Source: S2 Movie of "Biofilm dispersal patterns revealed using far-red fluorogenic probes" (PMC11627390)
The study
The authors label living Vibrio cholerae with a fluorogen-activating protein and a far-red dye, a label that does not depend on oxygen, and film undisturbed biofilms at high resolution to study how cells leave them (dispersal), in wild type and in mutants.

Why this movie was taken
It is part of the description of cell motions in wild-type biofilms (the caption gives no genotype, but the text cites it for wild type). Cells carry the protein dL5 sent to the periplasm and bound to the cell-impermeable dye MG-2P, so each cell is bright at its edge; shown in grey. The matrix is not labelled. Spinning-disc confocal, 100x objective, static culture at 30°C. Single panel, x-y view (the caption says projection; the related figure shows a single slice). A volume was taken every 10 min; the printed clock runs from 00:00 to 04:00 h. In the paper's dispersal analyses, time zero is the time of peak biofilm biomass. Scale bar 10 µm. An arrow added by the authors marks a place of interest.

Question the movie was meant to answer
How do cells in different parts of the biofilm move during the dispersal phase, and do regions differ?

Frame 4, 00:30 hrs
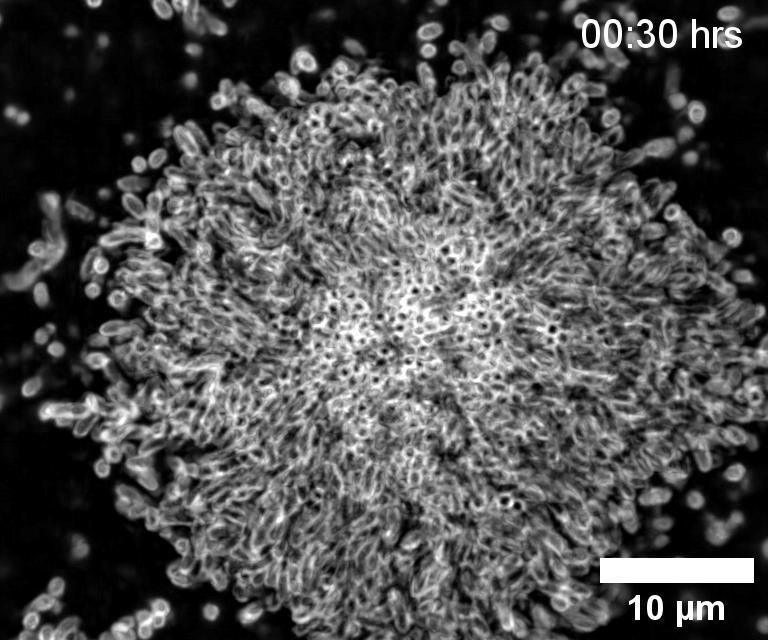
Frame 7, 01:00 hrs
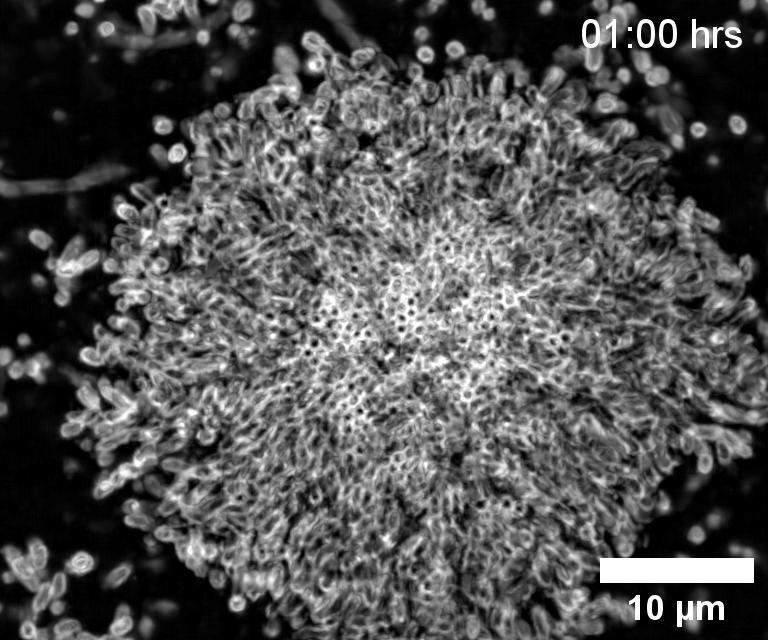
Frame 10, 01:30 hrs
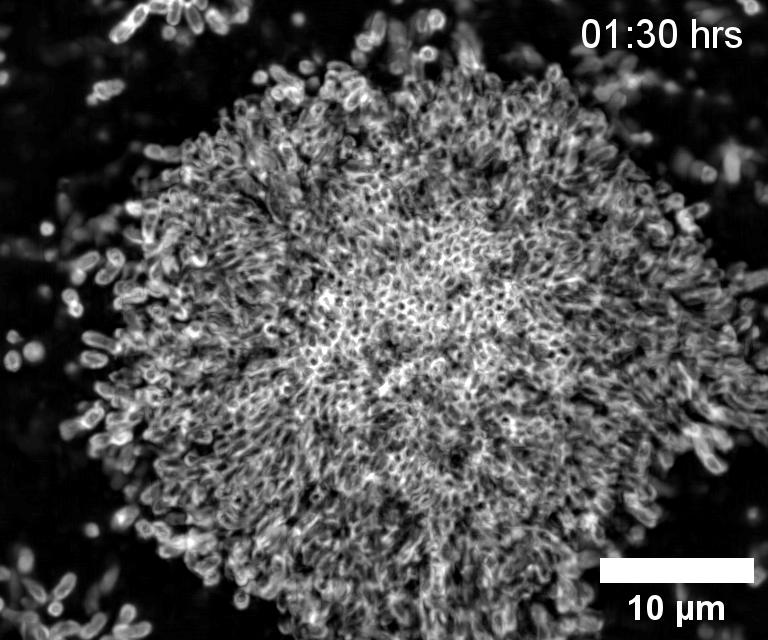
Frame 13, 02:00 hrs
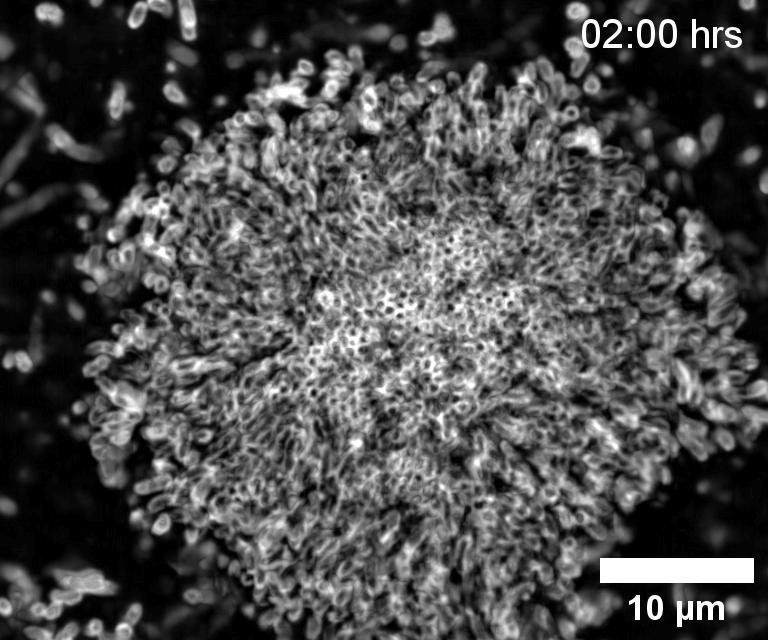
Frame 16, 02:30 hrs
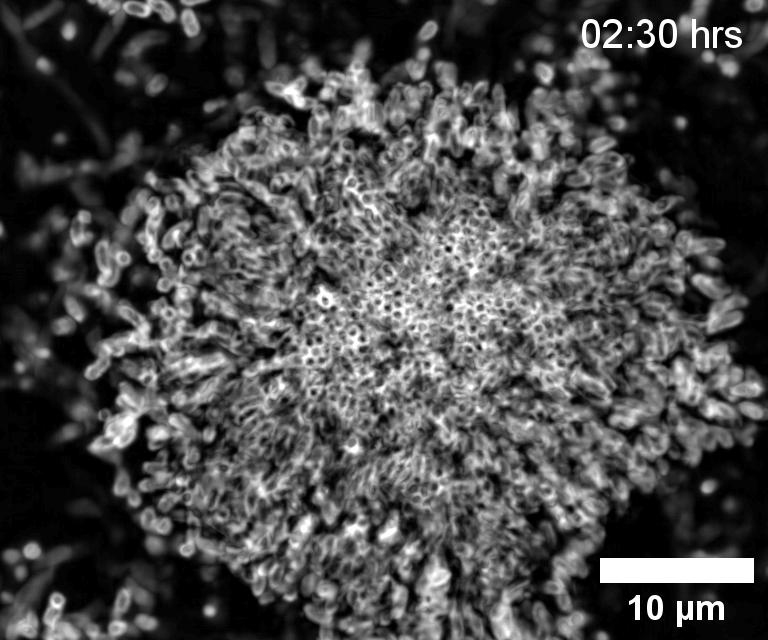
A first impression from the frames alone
One sector acts fluid-like from early on, with transient whorls, and later splits open. Seen: rods here form whorls or curved swirls (00:40, 02:30) that dissolve within one to a few images, while cells equally deep elsewhere keep their pattern. From 02:20 gaps open in this same sector, and it becomes separate rods by 03:00. Inference: a local weakness in matrix or packing exists an hour or more before visible dispersal and may predict where the biofilm opens. Regional heterogeneity is the question behind the movie; the added point is that early rearrangement may forecast the later opening.

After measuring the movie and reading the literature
The biofilm's loosest flank is already known
In one dispersing cholera biofilm, the flank where cells reshuffle most in the first two hours is among the first to open, but the authors already marked and plotted it, and this film does not show that early reshuffling predicts where a biofilm opens.

This film cannot show that early swirling forecasts where a biofilm opens. That needs several wild-type biofilms in 3D; one is available, and the test within it was null. The observation beneath the claim is real.

In this biofilm, rods on the upper-left flank form a whorl at 00:30-00:40, and another appears at nearly the same place at 02:20-02:30. Whorls elsewhere were not counted. With translation removed, this is the sector of 12 at 8-11 um that keeps its pattern least at 1-2 h: 0.61, against 0.75-0.84. Its neighbour is slightly lower in the first 50 minutes, and at 11-14 um the next sector ties with it, so the loose area is a flank with soft borders. It also drifts outward fastest in the first hour. Gaps there rise from 0.02 at 2 h to 0.17 at 3 h, the most at that depth. The opening is not unique: nearer the rim the lower right is more open at 3 h, and by 3.5-4 h it matches or exceeds this flank.

The authors already report this region. Their arrow points into it in the second and third showings of the film, the caption calls it a "representative dynamic region", and Figure 3D shows this biofilm with displacement vectors clustered there. They also propose local matrix variation and fluid-like areas. What is left is the whorls and the forecast.

For the forecast, radius-matched tiles give rho of -0.10 to -0.16 at 3 and 4 h and about zero at 2.5 and 3.5 h; 0 of 36 tests pass a rotation null. Local disorder of rod direction does not predict gaps. Among the other movies, S1 and S5 (delta-rbmB) show a negative relation at all times and S3, S4 and S6 are mixed. S1 is probably this same biofilm, so it is no replicate.

S1 also suggests the flank was opening at another depth during the early motion. At the arrow site its gap fraction is 0.10 against 0.02 around it at 00:40, and 0.37 at 02:00, when S2 shows 0.07. This is tentative. The alignment works at 3 of 4 times, its peaks stand out no more than in mutant controls, and at the whorl itself, about 4 um further out, S1 shows no early gap.

Seen: a flank that rearranges, drifts and opens. Untested: its mechanical weakness and the cause, since only cells are labelled. The next step is the deposited data for the five wild-type biofilms.

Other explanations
1. Early rearrangement truly forecasts the opening: about 12%. For: order of events in this slice; negative relation in S1 and S5. Against: in S2, across radius-matched tiles, rho is -0.10 to -0.16 at 3 and 4 h and about 0 at 2.5 and 3.5 h; 0 of 36 tests reach rotation-null p < 0.05 (lowest 0.083); without this sector -0.05 at 3 h and -0.14 at 4 h. The lower right opens as much with retention 0.78.
2. Cells tilting or passing through the slice: about 13% as the whole account, likely as a part. For: 10-min steps, one slice, no cell followed. Against: retention is low in nearly every interval, with net outward drift.
3. A whorl or orientational defect sets the opening: about 4%. For: a gap opens near the whorl site at frames 18-19; local order is low (0.24-0.27). Against: 60-90 deg is equally disordered (0.23-0.24); order against gap growth is rho 0.22, 0.02, 0.02, -0.10.
4. Drift, focus or display artefact: about 1%; the motion is sector-specific and global drift is small.

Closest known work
Nearest, opened: PMC11627390 (source). Same biofilm, same sector, same fluid-like idea and matrix hypothesis. Left over: description of the whorls, the sector measurements, and a null within-film forecast test.
PMC13524836 (opened, passages): Bacillus subtilis biofilms disperse locally and anisotropically, with cells flowing outward from the interior (PIV); differs in organism and mechanism (gamma-PGA hydrogel).
PMC8599862 (opened, passages): growth-driven flow and radial order in growing V. cholerae biofilms; suggests radial alignment could ease dispersal, no dispersal data.
PMC7768729 (abstract only): V. cholerae dispersal genes. PMC13469578 (abstract only): holes at topological defects in MDCK monolayers, analogy only.

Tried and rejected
Forecast test in S2 (3 centres, 3 early windows, 4 late times): 0 of 36 significant, some with the wrong sign at 2.5 h. Forecast in other movies: S1 rho -0.25 to -0.49, S5 -0.30 to -0.43, S3 -0.01 to -0.34, S4 +0.12 to -0.23, S6 -0.06 to -0.19; tiles overlap and no rotation null was run, so its p values are too small. Nematic order as predictor: no consistent relation. Radial alignment: low in the sector at r 9-12 in the first hour (0.025), but 60-120 deg is also low (0.037-0.068). Non-affine spread: highest or near highest here (0.03-0.07) but near whole-pixel resolution (0.065 um). S1 as an independent replicate: rejected as probably the same biofilm; the first template match was inconclusive. S1 gap at the whorl site itself: not early. One run returned nothing and was redone.

